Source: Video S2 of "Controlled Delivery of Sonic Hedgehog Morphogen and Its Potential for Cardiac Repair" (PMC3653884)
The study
The authors load the signalling protein Sonic hedgehog (Shh) into a coacervate (liquid droplets made of heparin and a synthetic polycation) and test Shh, free or in the coacervate, on cultured heart cells from newborn rats.

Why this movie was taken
It belongs to an oxidative-stress assay. Primary cardiomyocytes from 1–2 day old Sprague-Dawley rats were seeded on fibronectin and cultured for 2 days, by which time they were contracting spontaneously at about 1 beat per second. This group was then pre-treated for 48 h with 500 ng/ml free Shh protein and exposed to 200 µM hydrogen peroxide in serum-free medium for 2 h. The video was taken in the centre of the well just before the cells were harvested. Companion videos show an untreated control without peroxide and a group given Shh in the coacervate. Single panel, ordinary transmitted light, greyscale; no fluorescent marker. The preparation may contain a few fibroblasts. Frame interval, duration and scale are not stated.

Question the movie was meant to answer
Do cardiomyocytes given free Shh and then peroxide contract, and if so, how many, how fast and how regularly?

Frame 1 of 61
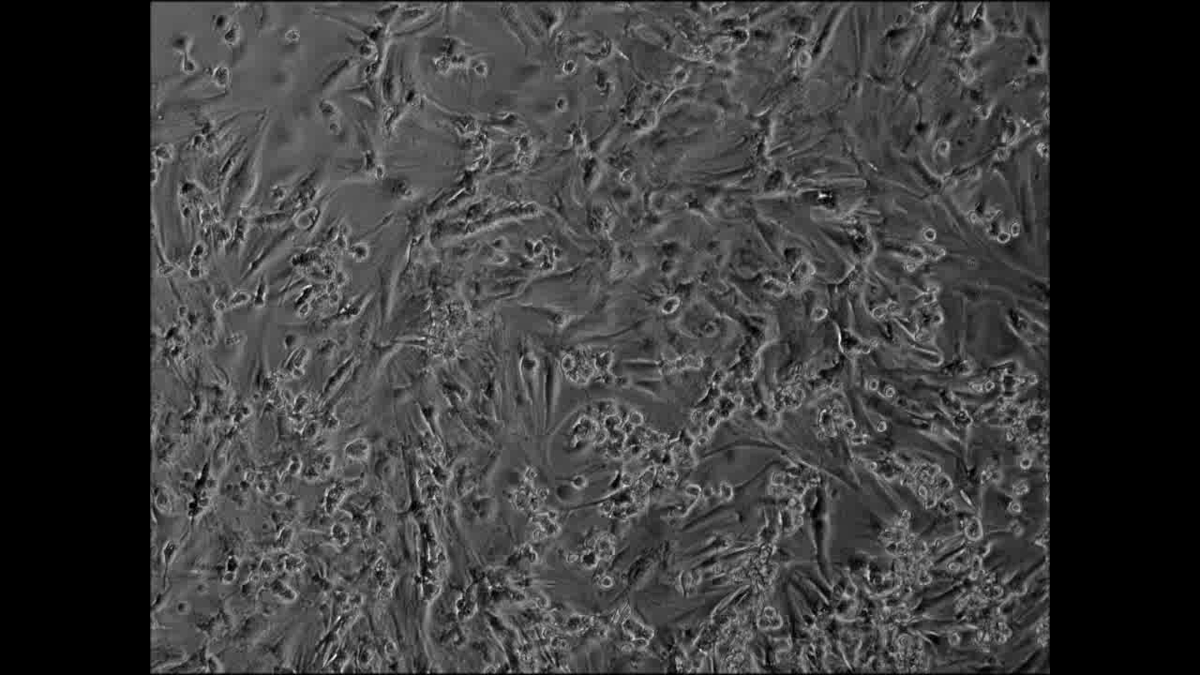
This is a layer of newborn rat heart muscle cells, probably with some fibroblasts, whose readout is the beat itself. In such cultures, spontaneous depolarisation lets calcium in through L-type channels, ryanodine receptors release more from the sarcoplasmic reticulum, sarcomeres shorten, and SERCA pumps calcium back so the cell relaxes; gap junctions can pass the impulse on, so touching cells beat together. Peroxide is known to disturb this by oxidising calcium-handling proteins and draining mitochondrial ATP, which can make beating irregular, stop it, or kill the cell. Shh, acting through Patched and Smoothened, may have raised survival defences during the 48 h beforehand. The movie asks whether contraction outlasts the insult.

At this moment the culture is structurally mixed. Many cells remain spread and elongated, lying side by side in streaks and fans that keep them in contact, so adhesion to fibronectin has largely held. Among and on them sit many rounded, refractile cells and granular clusters, and the smooth areas between may be bare or covered by very thin, flat cells. The rounded cells are probably injured or detaching, though some may never have spread after isolation, and without a pre-peroxide view I cannot assign them to oxidation. Shape alone also does not separate myocytes from fibroblasts, and one still cannot show beating.

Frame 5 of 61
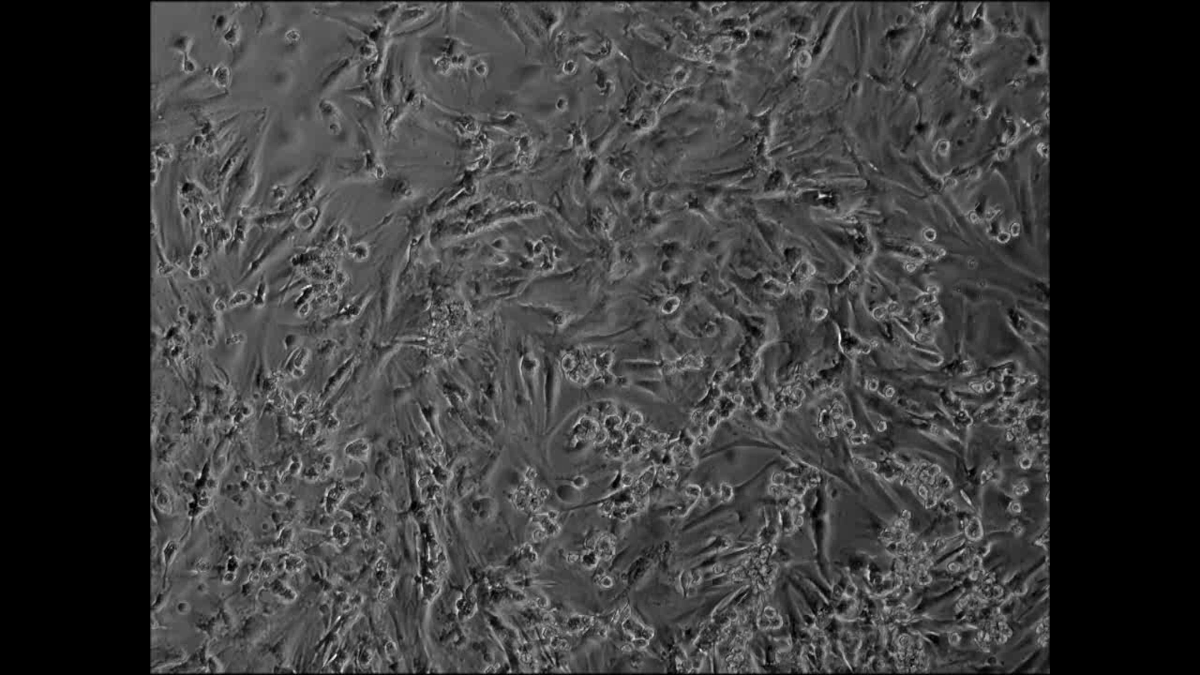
A crowded patch of myocytes along one margin of the layer is probably finishing a relaxation. Spread cells and rounded clusters there move back together between frames 1 and 5 and come to rest, while cells over the rest of the field do not share that displacement. This is what the end of a beat should look like, as SERCA lowers cytosolic calcium, cross-bridges let go and stretched neighbours recoil. The image is still sharpening from compression here, so I hold this as probable.

Outside that patch no spread cell visibly shortens, and most keep their length and contacts. They could be in a pause between beats, coupled to no active pacemaker, or unable to contract. Attachment is unchanged, with no cell rounding up or detaching, so the layer's structure holds while only part of it seems to work.

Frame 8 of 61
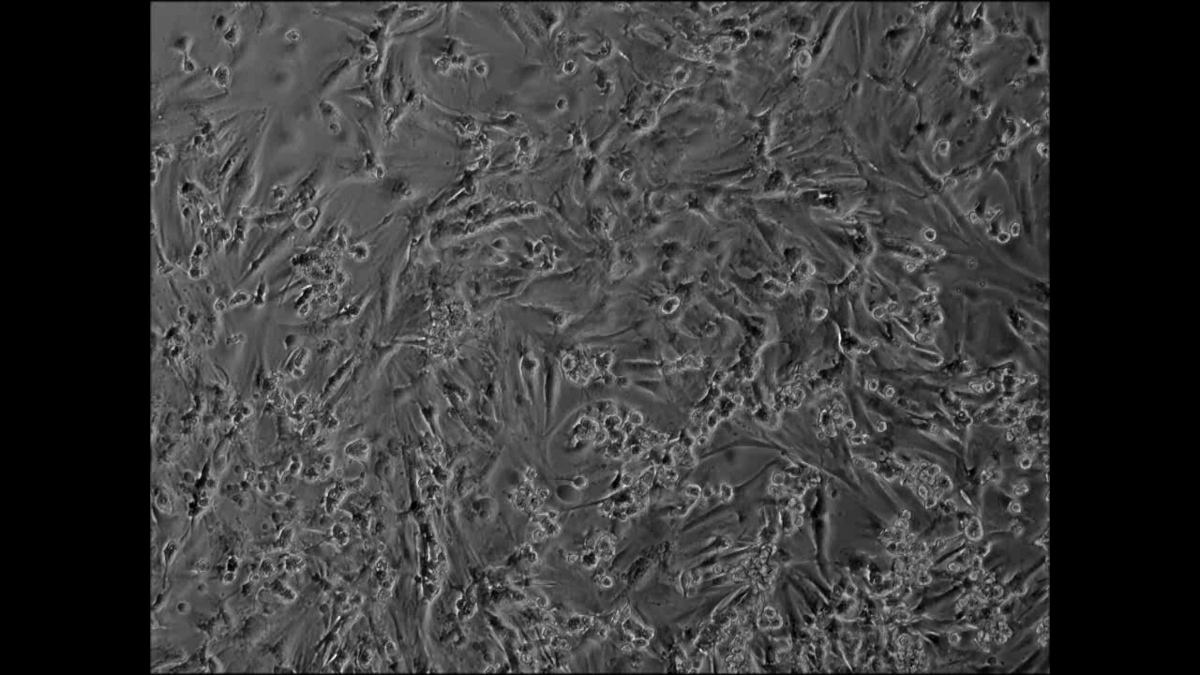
The marginal patch of myocytes is now at rest, with no displacement left from its earlier recoil, as expected of cells in diastole with calcium back in the sarcoplasmic reticulum. No coordinated contraction crosses the layer.

A few isolated sites are not still. Small dark cells and granular tufts in the middle of the layer, each only about a cell across, shift slightly while their neighbours hold position. Such local motion could be weak contraction of single myocytes or the wobble of loosely held cells, and one short step cannot decide between them. Elsewhere the elongated cells keep their length and the thin processes between neighbours are neither pulled taut nor slackened. This pause may be an ordinary interval between beats, so it says nothing about arrest.

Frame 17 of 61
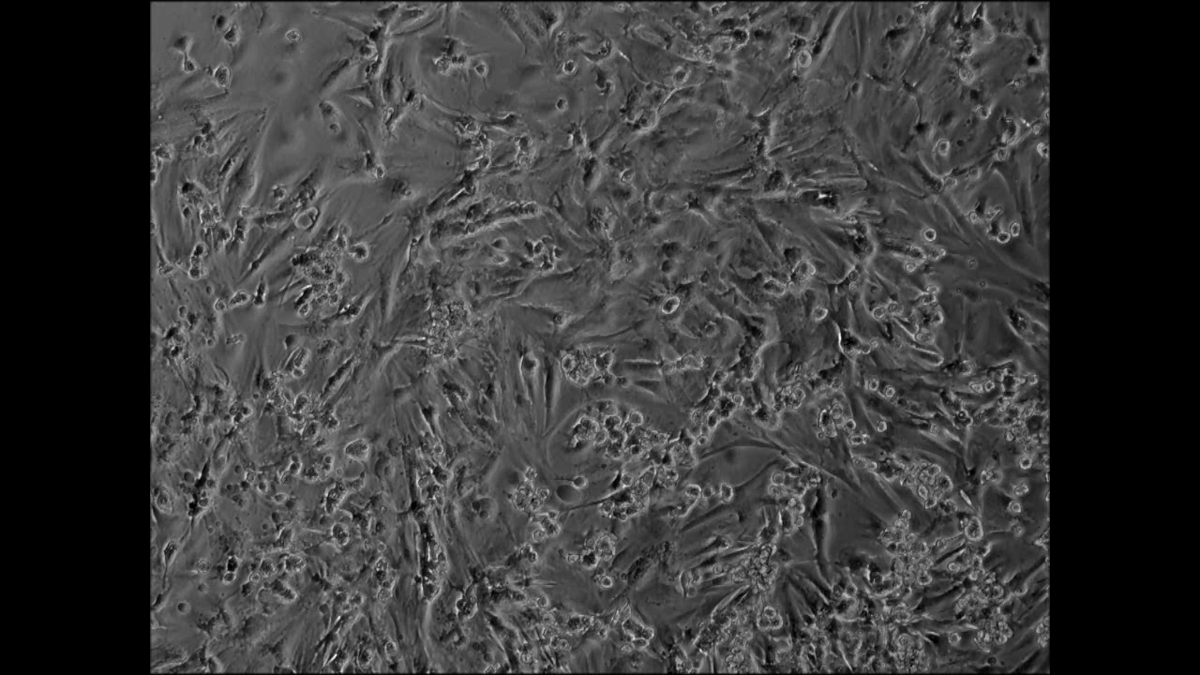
The marginal myocytes stay relaxed, while several isolated sites in the middle of the layer quiver on schedules of their own. A dark elongated cell near the central fan, and small cells on the far side of the clusters, move a fraction of their width one way and back again, out of step with one another, while the spread cells around them keep their outlines.

This reversal at separate places and separate times is what uncoupled cells would show. In newborn rat monolayers, blocking connexin43 is known to desynchronise calcium transients between neighbours (PMC3338611), and oxidised ryanodine receptors can leak calcium and give spontaneous waves within single cells (PMC6291498), so weak independent twitching after peroxide is plausible. It remains a guess here, because loosely attached or dying cells could also be jostled passively. No cell visibly rounds up, blebs or detaches.

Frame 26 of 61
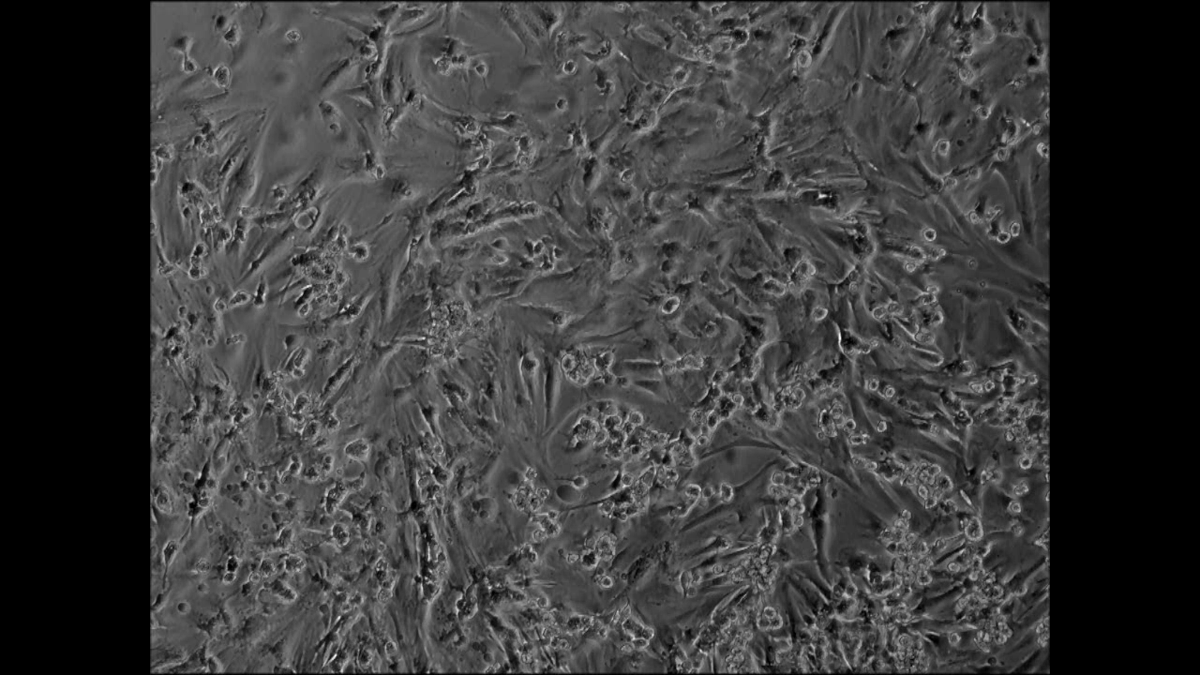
The crowded myocytes along one margin of the layer contract together. They are at rest at frame 20, have moved by frame 23 and reach their greatest displacement at about frame 26, and in about eleven patches the spread cells shorten or are drawn along with the rounded clusters resting on them. The patches pull in different directions but at nearly the same time, which stage drift could not do.

A rapid, shared onset is the mark of a beat: one depolarisation triggers calcium release in cells that are probably linked by gap junctions, and their sarcomeres shorten almost at once. Excitation, calcium release and cross-bridge cycling have therefore survived peroxide in these cells. The beat is small, well under a cell width, and does not recruit the rest of the layer, where most spread cells keep their length and only the isolated sites go on quivering. The idle region may hold silenced myocytes, uncoupled myocytes or fibroblasts, and its appearance does not separate these.

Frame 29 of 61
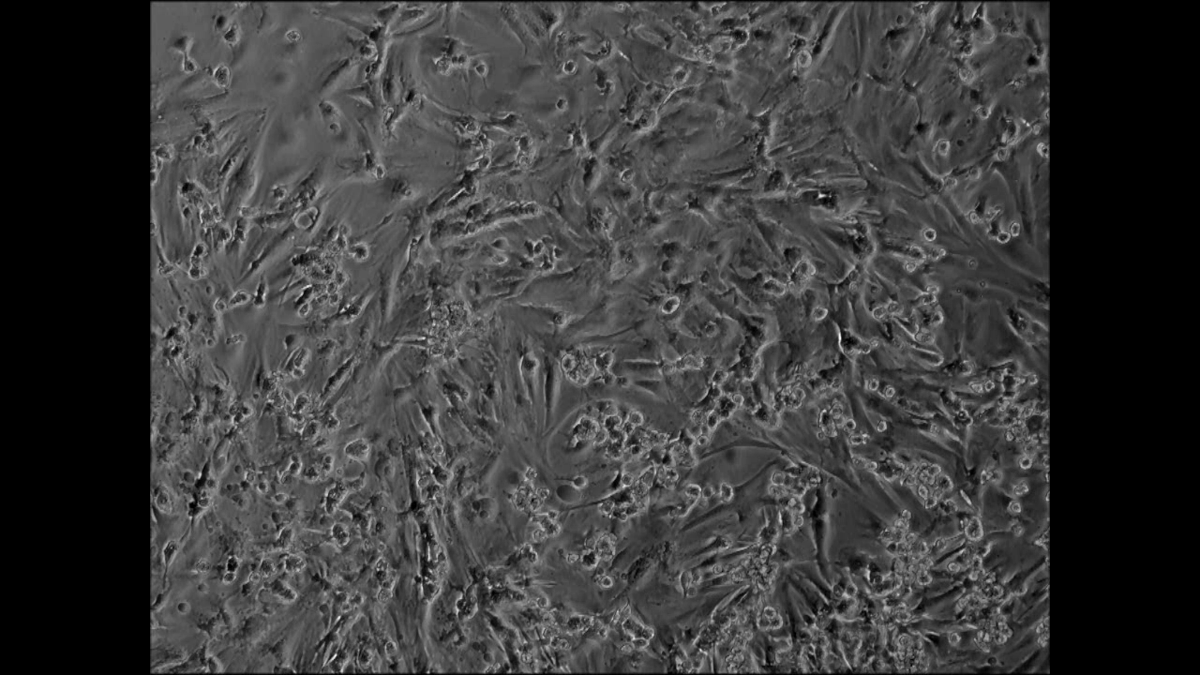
The marginal myocytes begin to relax. Their displacement falls by more than a third between frames 26 and 29, as the shortened cells lengthen and the clusters on them slide back, which fits SERCA and sodium-calcium exchange lowering cytosolic calcium after the peak.

The patches do not all turn together. A few hold their contraction through frame 29 while the others already recoil. That lag could mean the impulse reached them slightly later through conducting neighbours, or that they clear calcium more slowly or are being pulled by cells around them. Elsewhere the spread cells near the centre of the layer keep their curved edges and take no part in the beat. Contraction is therefore a local property of this layer after free Shh and peroxide, and persistent spreading elsewhere is weak evidence of cardiac function.

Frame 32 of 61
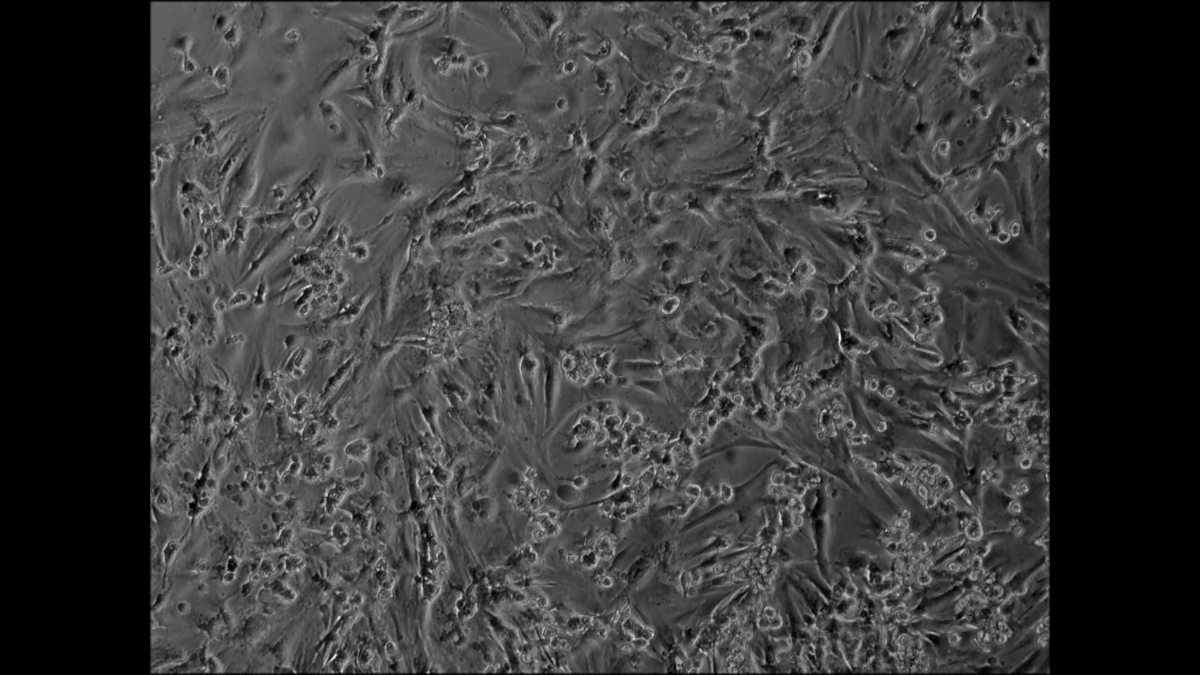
The marginal myocytes keep relaxing and by frame 32 have recovered about three quarters of their excursion. The patches that held their contraction longest are still recoiling behind the others. The fall is slower than the rise: the contraction went from rest to its peak within about six frames, and it has been fading for another six. A quick upstroke and a slower recovery are what calcium-driven shortening generally gives, since release through ryanodine receptors is faster than reuptake by SERCA.

Complete recoil without residual shortening would argue against contracture in these cells. The rest of the layer did not follow the beat. Many myocytes in newborn rat cultures can fire on their own, so failure to follow probably means that cells there are poorly coupled, inexcitable, too weak to shorten visibly, or not myocytes.

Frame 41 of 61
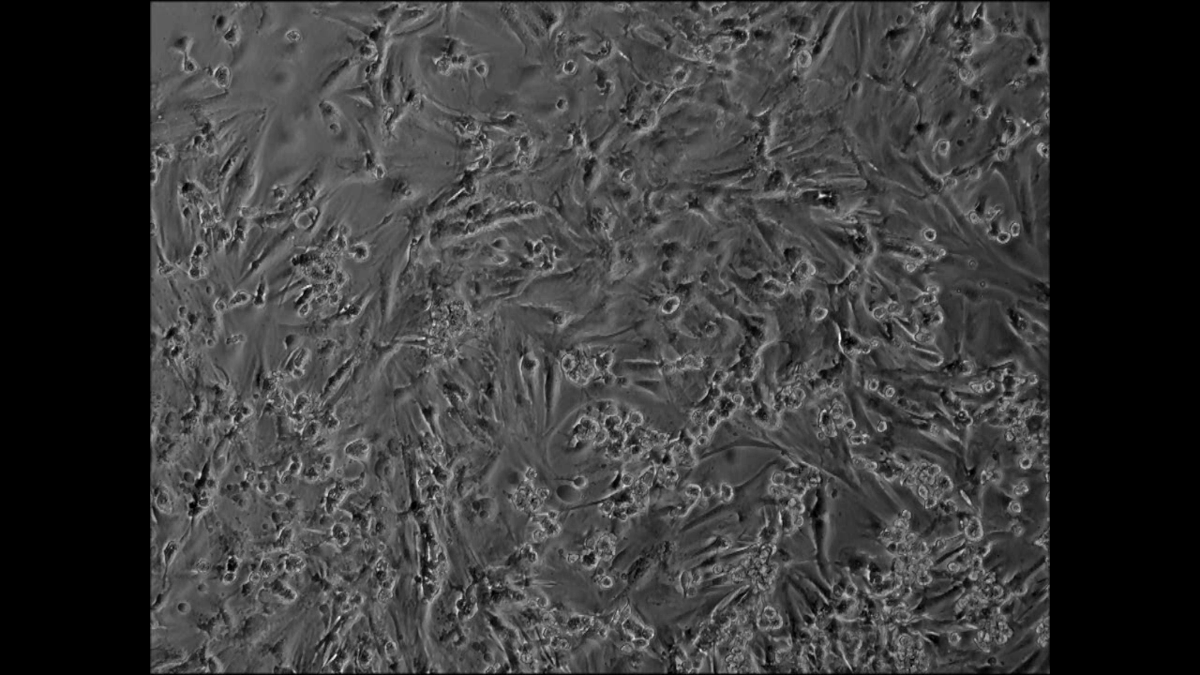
The marginal myocytes finish relaxing by about frame 35 and then lie still through frame 41. They return to their earlier resting position, so calcium removal and cross-bridge release were complete and these cells are not sliding into contracture. From onset to rest the beat lasted about 15 frames.

Through this pause the isolated sites in the middle of the layer keep quivering, each a fraction of a cell width and on its own schedule. The dark elongated cell near the central fan swings to and fro while the fan's spread cells keep their length, and the tapering process among the central clusters neither tightens nor slackens. Two kinds of activity therefore coexist: a patch that beats as a unit and then rests, and scattered cells that move independently. The second kind may be uncoupled twitching or calcium waves within single cells, but without a calcium reporter passive wobble is not excluded.

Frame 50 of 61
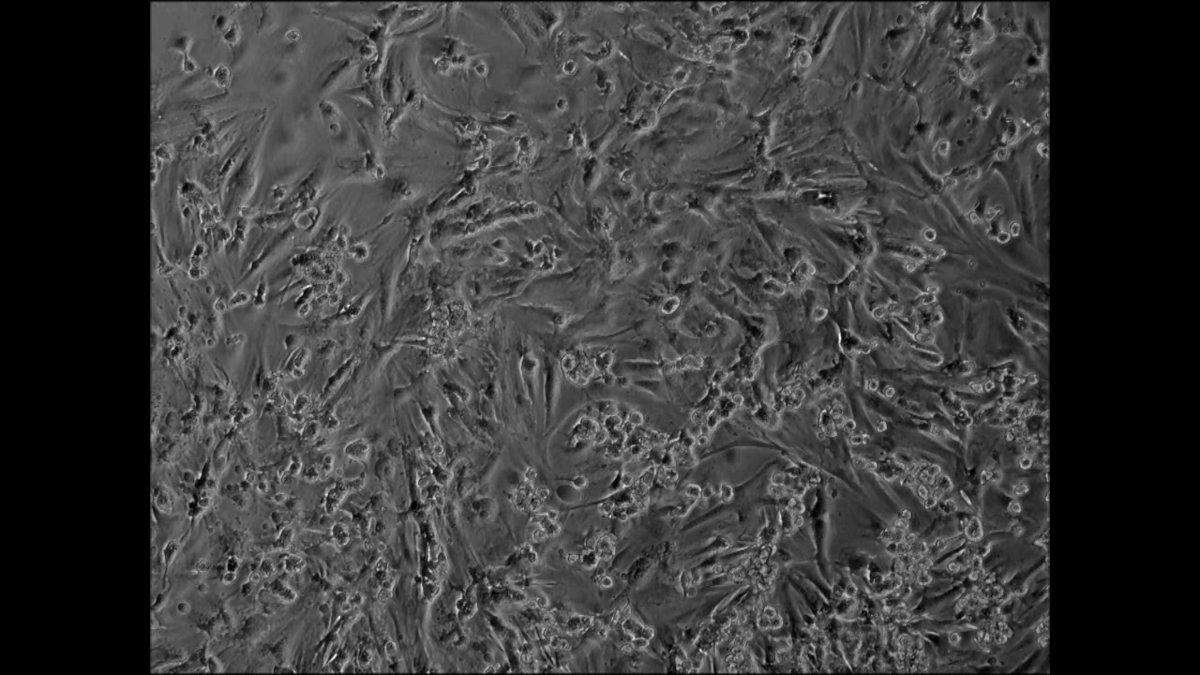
The marginal myocytes remain in their pause. Nothing in that patch moves between frames 41 and 50, so these cells sit in diastole rather than twitching continuously.

The isolated sites are now long enough observed to show some rhythm. The best defined repeat about every 9 or every 14 frames and are out of step with one another. If they are contracting, single cells or small groups are firing on their own clocks, as expected where gap-junction coupling has been lost or neighbouring myocytes have fallen silent. A new image arrives only every third frame, so the fastest of these rhythms are poorly sampled.

Most spread cells still neither shorten nor get pulled, and some are probably fibroblasts or silenced myocytes. The rounded cells do not bleb, swell or lift off, so whatever injury they carry is not visibly advancing.

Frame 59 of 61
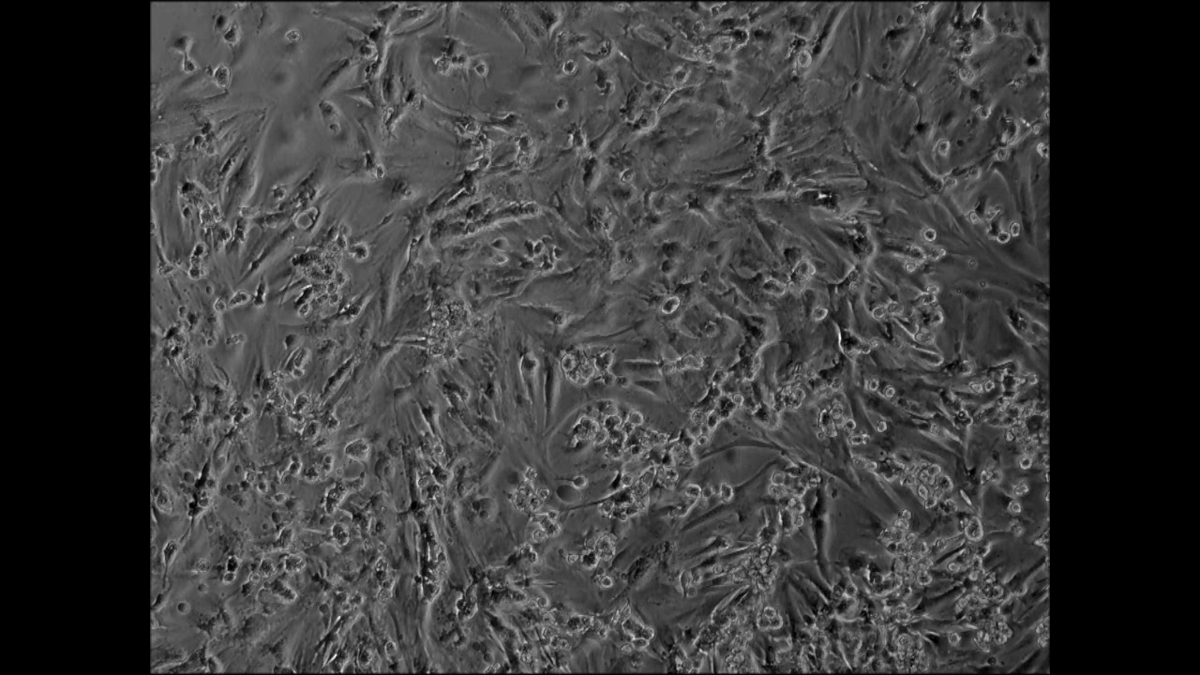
The marginal myocytes beat again. They start to move by frame 53, reach their peak at about frame 56 and are only beginning to relax at frame 59. The same patches move in the same directions and by nearly the same amount as in the beat that peaked at frame 26, and the same few patches trail slightly. Repetition this exact points to one pacemaking focus driving a coupled group by the same route each time.

Peak to peak, the interval is about 30 frames. For the assay, that gives a small contracting group with a steady rate, while most of the layer does not follow and the isolated sites quiver independently. Excitation, calcium release and sarcomere shortening therefore survive peroxide in some myocytes, and what is missing is recruitment of the rest. Calcium imaging with pacing would show whether the idle cells fail to excite, fail to couple or cannot shorten, and a myocyte marker would show how many are myocytes at all.

